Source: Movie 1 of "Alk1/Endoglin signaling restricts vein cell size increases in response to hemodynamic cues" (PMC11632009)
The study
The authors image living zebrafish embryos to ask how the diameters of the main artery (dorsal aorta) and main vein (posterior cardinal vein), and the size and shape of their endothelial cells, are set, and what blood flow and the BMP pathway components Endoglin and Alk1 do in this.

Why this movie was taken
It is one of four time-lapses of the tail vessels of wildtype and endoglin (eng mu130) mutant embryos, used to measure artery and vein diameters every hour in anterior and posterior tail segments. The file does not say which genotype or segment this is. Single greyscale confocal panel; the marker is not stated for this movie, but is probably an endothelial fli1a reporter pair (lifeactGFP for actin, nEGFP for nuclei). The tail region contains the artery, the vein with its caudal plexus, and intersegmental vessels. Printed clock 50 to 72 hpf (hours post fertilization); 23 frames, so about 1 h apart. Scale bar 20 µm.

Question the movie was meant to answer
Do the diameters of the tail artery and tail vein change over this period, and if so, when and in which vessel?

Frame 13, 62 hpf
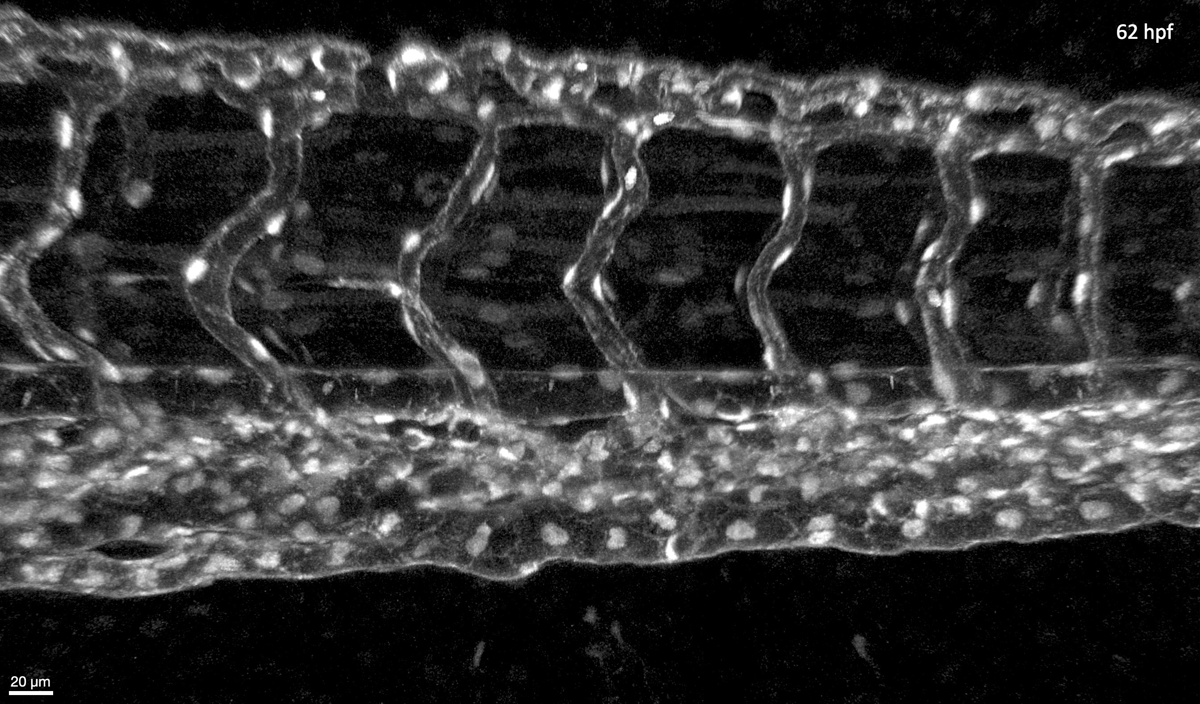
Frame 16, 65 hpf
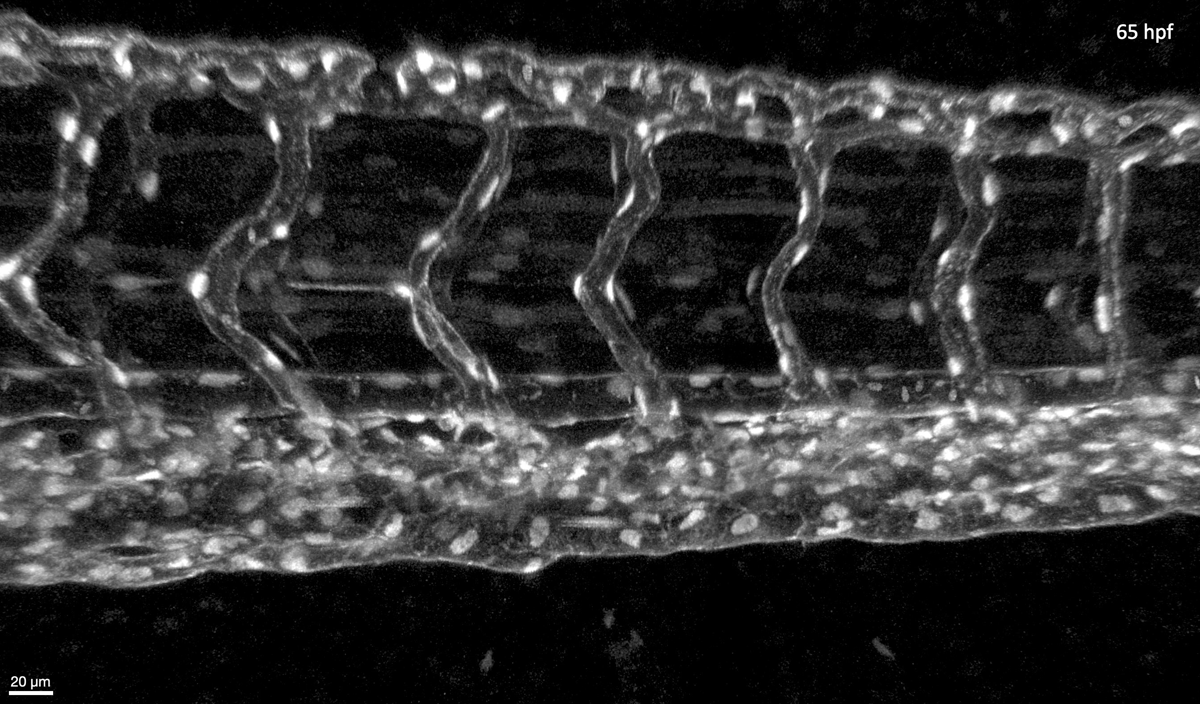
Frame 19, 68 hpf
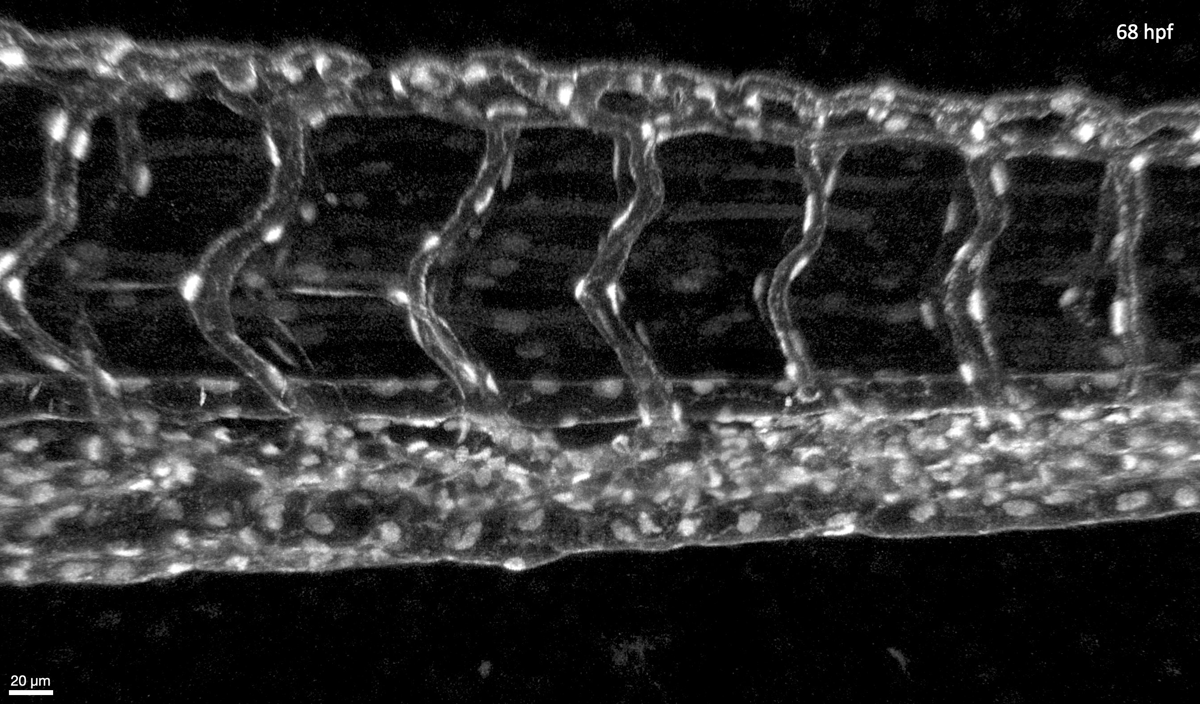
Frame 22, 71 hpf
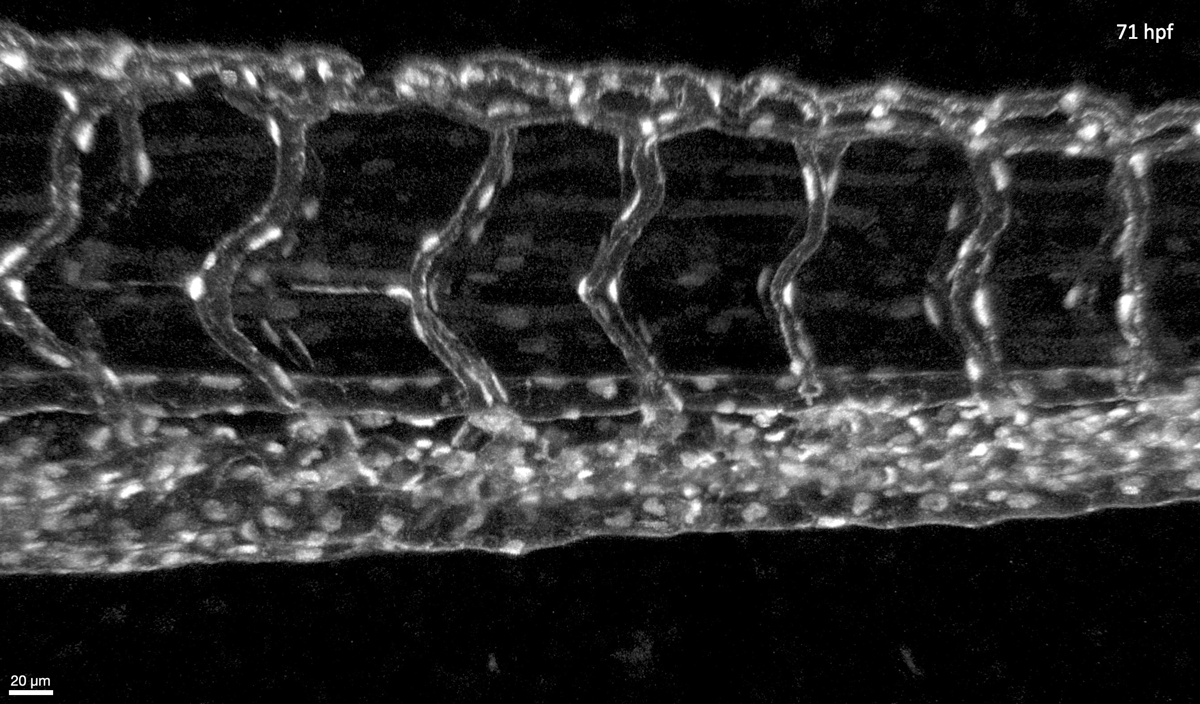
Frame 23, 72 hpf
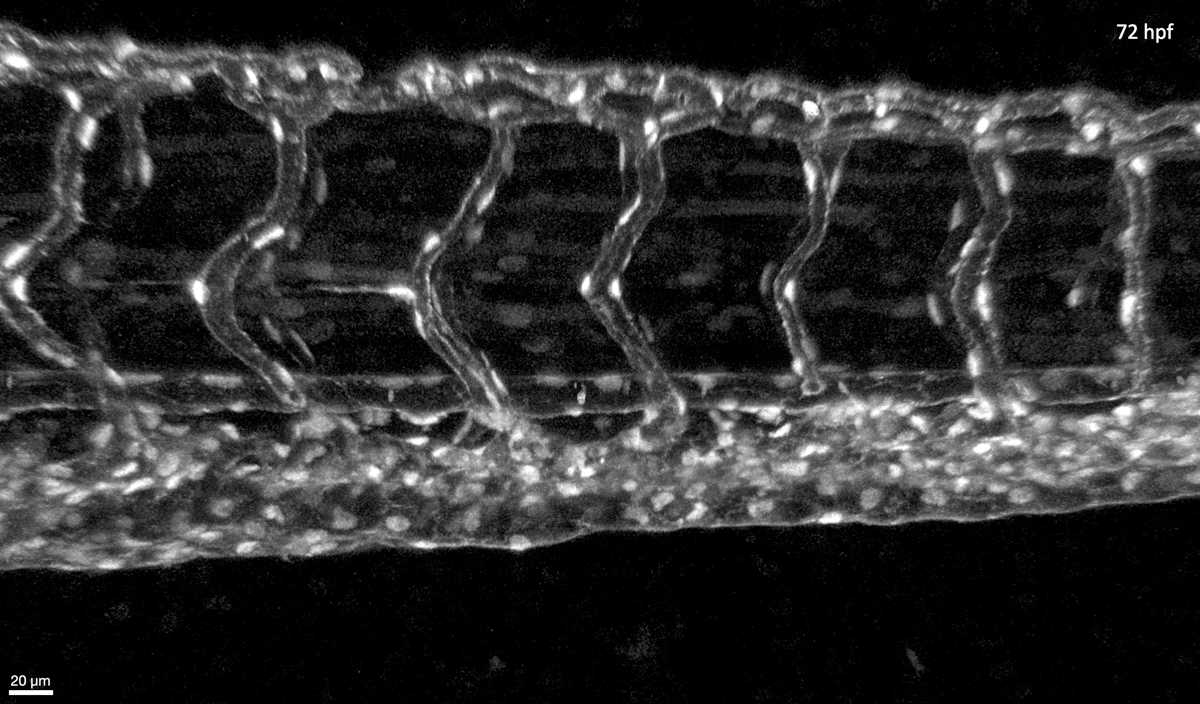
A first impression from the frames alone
The aorta narrows by lifting its floor while its roof stays in place. Frames: the aortic walls stay about 20-22 µm apart until about 61 hpf, then close to about 15 µm by 72 hpf. The roof keeps its position against the muscle and the floor rises along the whole segment. Known: in wildtype embryos the aorta narrows in this period as its endothelial cells elongate. Inference: the roof may be anchored to tissue around the notochord so that uniform narrowing pulls only the free floor upward, or floor cells may behave differently, for example by shape change or by having lost cells to blood formation. A one-sided mechanism is not something the background describes.

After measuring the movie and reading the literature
Tail artery narrows mostly by raising its floor
As the zebrafish tail artery narrows between about 61 and 72 hours, its lower wall does most of the moving in five of the eight stretches measured in two wildtype movies, while its upper wall stays within about 1.4 µm of its place under the body axis; why is untested.

Decisive tests are missing: no optical cross-sections, no detachment of the roof, no separate roof and floor cell outlines. Cause is therefore untested; only wall position was measured, in four projected movies.

The zebrafish dorsal aorta lies just under the notochord and above a soft venous plexus. The source paper plots its hourly diameter: narrowing in wildtype, widening in endoglin mutants (Fig. 5). The first reader saw the wildtype narrowing as one-sided. Because the frame drifts and turns, I registered each stretch between intersegmental vessels to its own muscle.

The observation holds in part. The walls are 19-21 µm apart until about 61 hpf and 13.6 µm apart at 72 hpf. In 3 of 5 bays here and 2 of 3 in the other wildtype movie, 5 of 8 in all, the floor rose 2.5-4.1 µm while the roof shifted at most 0.9 µm. In the other three the floor rose 0.9 µm or less and the roof shifted 0.5-1.4 µm; plexus brightness may hide the floor, but I cannot show that. The roof is nearly, not strictly, still: it moved ventrally in 6 of 8 bays. Dark space opens beneath the floor from about 57-61 hpf, which directly shows the floor separating from the plexus in the anterior bays.

The mutants test whether one-sidedness belongs to narrowing alone. Their roof stayed within 0.5 µm in 6 of 7 bays, but clear floor lowering appeared in only 3 of 7. Between 50 and 72 hpf their roof moved up about 1-2.7 µm, mostly early. That fits a roof that is usually held, but it is weak evidence, and genotypes are assigned by matching Fig. 5.

The simplest account is a tube held on its dorsal side by axial tissue, which I put at 0.7. Loss of floor cells to blood formation is unlikely, since emergence is cited as over by 60 hpf (PMC11392406). Pushing by ventral tissue fits poorly with the gap. Different floor cell behaviour stays open: PMC11392406 reports smaller, more elongated ventral cells, yet assigns most mutant widening to dorsal cells. Which wall moves does not say which cells change.

Novelty is modest. PMC8085226 already describes the aorta as confined by the rigid notochord, and PMC11392406 describes dorsal flattening and proposes the notochord as a constraint. What is left is the measured wall displacement and the space opening under the floor; in the figures and passages I read, the source paper plots diameter only. I call it a new case of a known kind.

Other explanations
1. Floor cells behave differently. Untested here: cell outlines and roof and floor nuclei could not be separated in projections. For: PMC11392406 finds ventral cells smaller and more elongated at 48 and 72 hpf. Against: they already differ at 48 hpf, and that paper assigns most mutant widening to dorsal cells while the floor is the moving wall in 3 of 7 mutant bays here, so wall movement does not identify the changing cells. About 0.3 as a contributor.
2. Loss of floor cells to blood formation. Untested here. Against: narrowing begins at about 60-61 hpf, and no emergence after 60 hpf is cited in PMC11392406. About 0.05.
3. Ventral tissue pushes the floor up. For: the ventral tail edge rises about 45 px over frames 12-23 (lab frame, automatic, not checked by eye). Against: space opens beneath the floor in the readable bays. About 0.1.
4. Drift, in-plane rotation or roll. The first two are removed by local registration; roll was not measured but would not narrow a round vessel in projection. About 0.05.
5. Plexus glare misplaces the floor. Affects bays that fail and perhaps the size of the rise elsewhere; the sharp floor line above dark space cannot be glare.

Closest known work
Nearest: PMC11392406 (opened), 3D aorta reconstruction in wildtype and Endoglin-deficient embryos at 48 and 72 hpf. Same: narrowing, dorsal-ventral asymmetry, dorsal flattening, and the stiff notochord against compliant vein offered as a possible cause. Left as new: hourly displacement of each wall against the muscle in the tail, and the space opening under the floor.
PMC8085226 (opened): aorta confined by rigid notochord; diameter falls after 42.5 hpf; no roof and floor tracking in the passages read.
PMC6105311 (opened): floor cell emergence, reducing diameter; no fixed-roof statement found.
PMC12848307 (opened): constriction of intersegmental vessels by circumferential actin; different vessel.
Searches for a fixed roof or notochord anchoring found no direct report.

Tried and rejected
Lab-frame positions alone (drift, with a jump at 68 hpf in all four movies). Column path tracing (jumps to the far side of the gap in main frame 23; loses the roof in movie 3 frame 23). Accumulating integer registration, replaced by direct registration. Movie 2 bay 2 floor (-8.8 µm in a check, -1.4): the overlay sits above the visible floor line, and a check shows that line descending, so I count it as a failure, not as support. The 50-52 hpf baseline in the main movie: floor too obscured; a check gave a mean rise of only 1.27 µm from it. My first report's 'five of seven' mutant bays rested on the weaker method and is withdrawn.

